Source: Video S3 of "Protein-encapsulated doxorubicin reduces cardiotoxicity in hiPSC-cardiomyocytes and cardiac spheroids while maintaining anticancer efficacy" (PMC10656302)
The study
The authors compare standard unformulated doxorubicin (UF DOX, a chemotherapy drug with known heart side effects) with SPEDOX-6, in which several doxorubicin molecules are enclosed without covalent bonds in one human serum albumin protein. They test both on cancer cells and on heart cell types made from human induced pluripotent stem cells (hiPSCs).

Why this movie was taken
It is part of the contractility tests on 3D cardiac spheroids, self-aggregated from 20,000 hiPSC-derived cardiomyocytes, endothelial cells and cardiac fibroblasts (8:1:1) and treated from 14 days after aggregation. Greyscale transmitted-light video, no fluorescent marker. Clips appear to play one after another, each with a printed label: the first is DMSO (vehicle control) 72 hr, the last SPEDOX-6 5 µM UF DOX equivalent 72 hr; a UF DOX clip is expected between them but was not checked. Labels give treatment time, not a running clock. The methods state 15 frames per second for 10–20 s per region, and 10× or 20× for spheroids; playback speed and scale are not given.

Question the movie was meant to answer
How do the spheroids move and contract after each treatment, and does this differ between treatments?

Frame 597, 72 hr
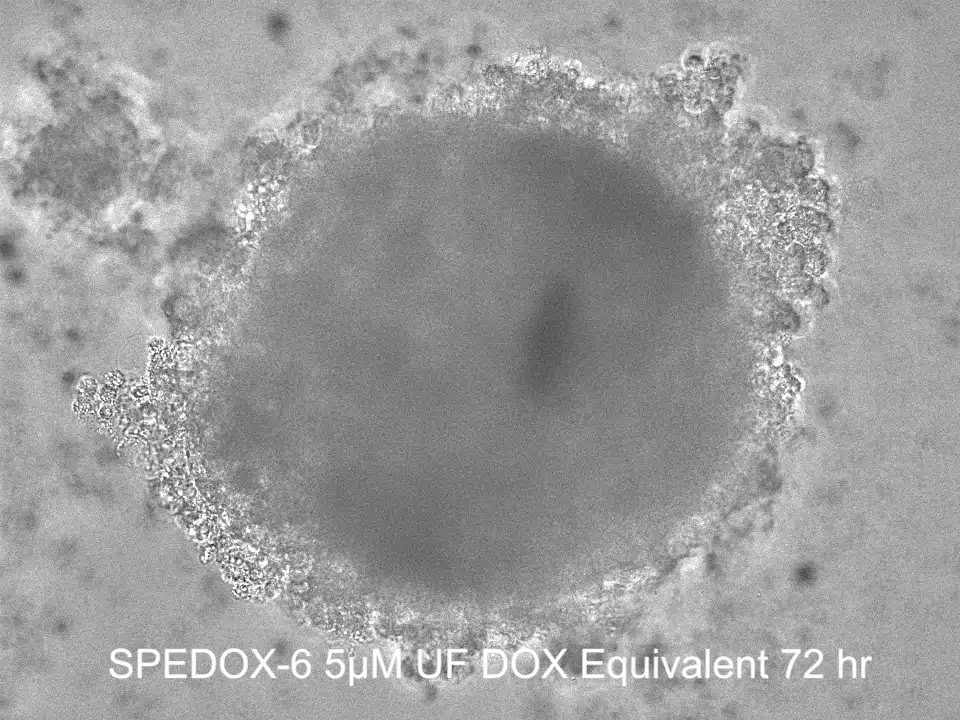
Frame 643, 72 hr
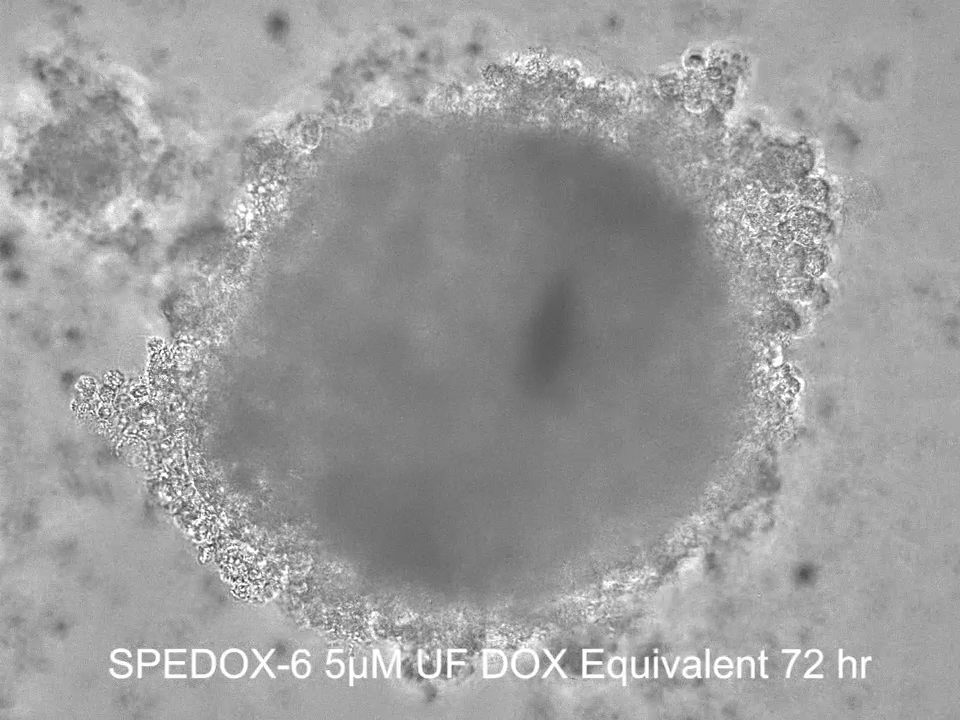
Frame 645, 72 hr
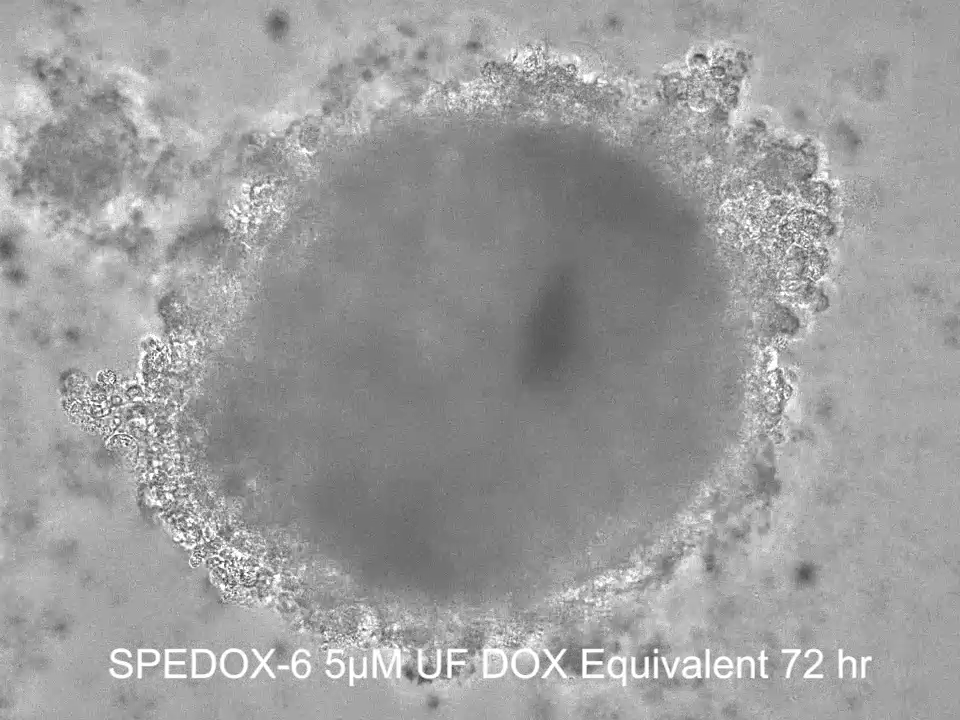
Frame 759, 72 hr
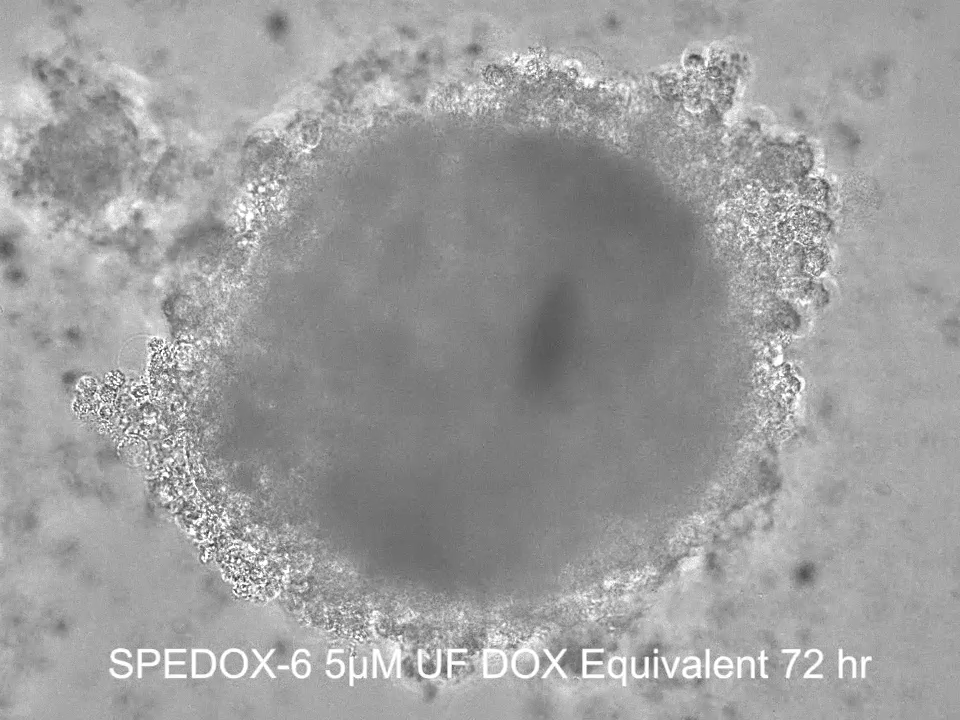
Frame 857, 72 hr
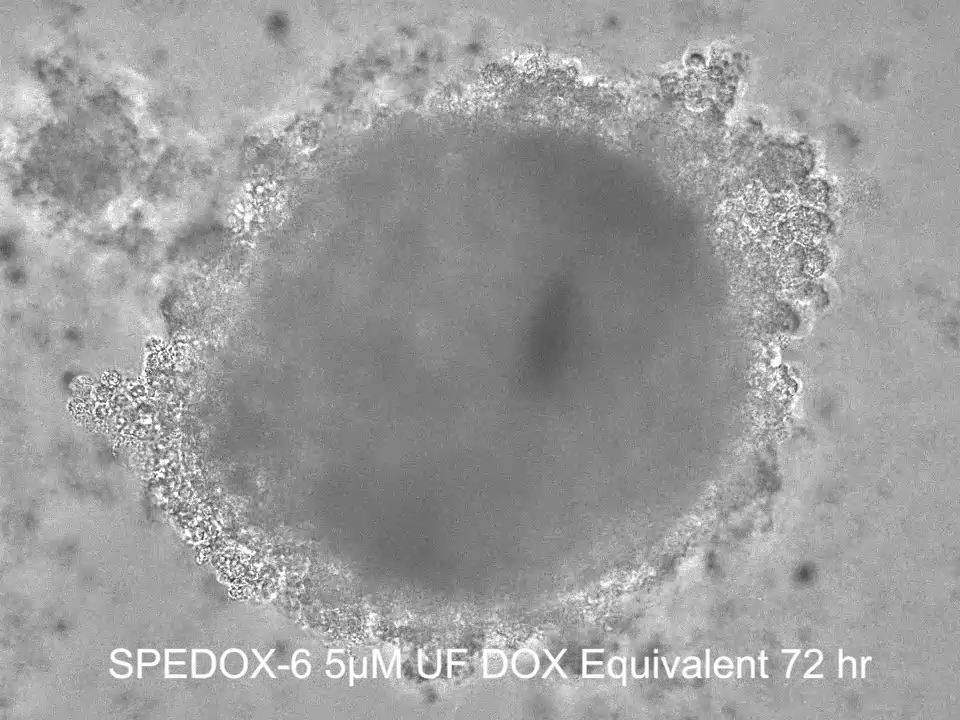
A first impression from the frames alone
An injured shell surrounds a sharply demarcated core that still beats at full displacement. Seen: rounded, grape-like cells form a fairly narrow layer around a smooth core. The boundary between them is distinct around most of the circumference, and the whole assembly contracts twice, moving its rim about as far as the control does. Damage and beating are therefore spatially separated in this spheroid. Known: graded drug exposure normally falls off with depth, and SPEDOX-6's developers report that non-myocytes are more vulnerable than cardiomyocytes. Inference: the abrupt edge may mark a penetration front of the albumin-bound drug, selective killing of a surface layer of endothelial cells or fibroblasts, or extrusion of dying cells by a core that keeps its junctions. A core that sheds injured cells and stays coupled would be a different kind of protection from lower uptake by every cell.

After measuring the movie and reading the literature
Drug-treated heart spheroids frayed outside but still beating
Two mini-hearts treated with albumin-wrapped doxorubicin each had a rough coat of rounded cells around a smooth centre that still beat, but more weakly than its control, and two treated with plain doxorubicin had a similar coat around a centre that did not beat.

No test here identifies the rim cells, shows that they are dead, or maps the drug in section, so what follows separates appearance from cause. 

The picture the first reader described is real. After 72 hours in SPEDOX-6 the spheroid wears a coat of rounded, grape-like cells around a smooth interior, and it beats twice. A second SPEDOX-6 spheroid, in the GCaMP clip of Video S4, has the same coat and also moves: 2 of 2 in brightfield. A third, in widefield fluorescence, shows only a bumpy edge. 

Two parts of the reading fail. First, the beat is not at full displacement. Block tracking gives a median of 8.0 px against 11.7 px in DMSO, and a 90th percentile of 20.1 against 24.1 px. The lower-left rim may match the control, but tracking is poor there; well-tracked rim points move 4-7 px. In the GCaMP pair motion is 5.8 px against 29.7 px. The fluorescence pair shows no difference, both being near rest. The paper's own trace plots about 0.15 against 0.41 mm and its text says force and rate were altered. 

Second, the layered look is not a mark of protection. Unformulated doxorubicin gives a rim in 2 of 2 spheroids, equal or wider relative to radius (0.25, 0.24 against 0.23, 0.15), on interiors that do not move. Neither DMSO spheroid has a full coat, but one has granular lobes and a band of 0.14, so the measure separates conditions only within a line. In these few spheroids a rim goes with doxorubicin, and beating beneath it distinguishes the formulations. 

The cause is open. Endothelial red signal is dimmest at the edge of the DMSO spheroid and drug-channel red shows no step at rim depth, yet the red/green ratio is highest in the outermost band. These widefield, rescaled images are weak evidence either way. Fibroblasts are unlabelled, and extrusion cannot be judged from ten seconds. 

The simplest account is ordinary surface injury plus the partial myocyte sparing already claimed. RNA fits in part: three cardiomyocyte genes stay near vehicle and proliferation genes nearly vanish, but TNNI3 falls to a third, with two SPEDOX-6 samples. Outer-cell sensitivity to doxorubicin was shown in tumour spheroids in 1987. What remains is modest: a rim not mentioned in the passages read, beside LDH close to vehicle.

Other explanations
Percentages overlap because rivals can be true together.
1. Selective killing of a surface layer of non-myocytes (about 20%). For: ECs and CFs suffer about equally from both formulations in 2D (Fig. 4B, 4G); endothelial means fall. Against, for ECs: in the one DMSO reporter spheroid the EC red signal is lowest at the edge and rises inward (20 at 0-20 px to 131 at 320 px), though the red/green ratio is slightly higher in the outermost 20 px (0.59) than just inside (0.48, 0.40). Thickness of a sphere alone dims edges, so the test is weak. Fibroblasts are unlabelled: untested.
2. Penetration front of albumin-bound drug (about 7%). Against: in the one SPEDOX-6 reporter spheroid red rises smoothly inward (41 to about 185) with no step at rim depth, and free drug gives an equal or wider rim. For: the red/green ratio is highest in the outermost 20 px (1.78, then about 1.4 falling to 1.15). RFP and DOX share red, and scaling is unknown, so this cannot be settled.
3. Active extrusion by a coupled core (about 10%). For: rounded cells outside a coherent core. Against: one time point, no cell seen leaving, no junction marker.
4. Pre-existing loose cells or debris (about 15%). For: debris in all brightfield main-movie wells and granular lobes on the DMSO spheroid. Against: the rim surrounds most of the edge in 4 of 4 drug-treated brightfield spheroids and not in the GCaMP DMSO one. No pre-treatment image exists.

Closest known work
Nearest opened: PMC10656302 (source; passages and figures): same preparations, better-kept beating and non-myocyte toxicity. Left over: the rim itself and its coexistence with near-vehicle LDH, not described in the passages read. 
PMC2001700 (opened, passages): outer cells of tumour spheroids are more sensitive to adriamycin (doxorubicin) than inner cells, and cycling cells lie mostly outside. Same: outside-in sensitivity. Differs: tumour cells, free drug, clonogenic assay, no beating. 
PMC12985372 (opened, passages): hPSC-ECs more sensitive to doxorubicin than hPSC-CMs or fibroblasts. Differs: 2D, free drug, and ECs raise myocyte toxicity. 
PMC5539326 (opened, passages): doxorubicin apoptosis in three-lineage human cardiac spheroids. Differs: 24 h, no rim/core statement in the passages read. 
PMC7033479 (opened, passages): outer layers of cardiac spheroids have aligned cells; some regions beat more strongly. No doxorubicin comparison used. 
PMC10743567 (abstract only): albumin-modified doxorubicin nanoparticles penetrate breast spheroids.

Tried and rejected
Affine strain fits: residuals (6-8 px) rival the motion, so no shortening strain is quoted. Polar core/rim zones: misplaced in DMSO, and core vectors noisy in the smooth region, so whether core and rim move together is not established beyond visual impression. Low-correlation landmarks were not used as numbers. GCaMP green as a rim-activity test: the overlay is thresholded and DMSO too shows none in its outer band. Widefield reporter clips as a motion test: too close to rest. Literature searches found no direct match for a doxorubicin-injured rim on a beating cardiac spheroid; this is not proof of absence.

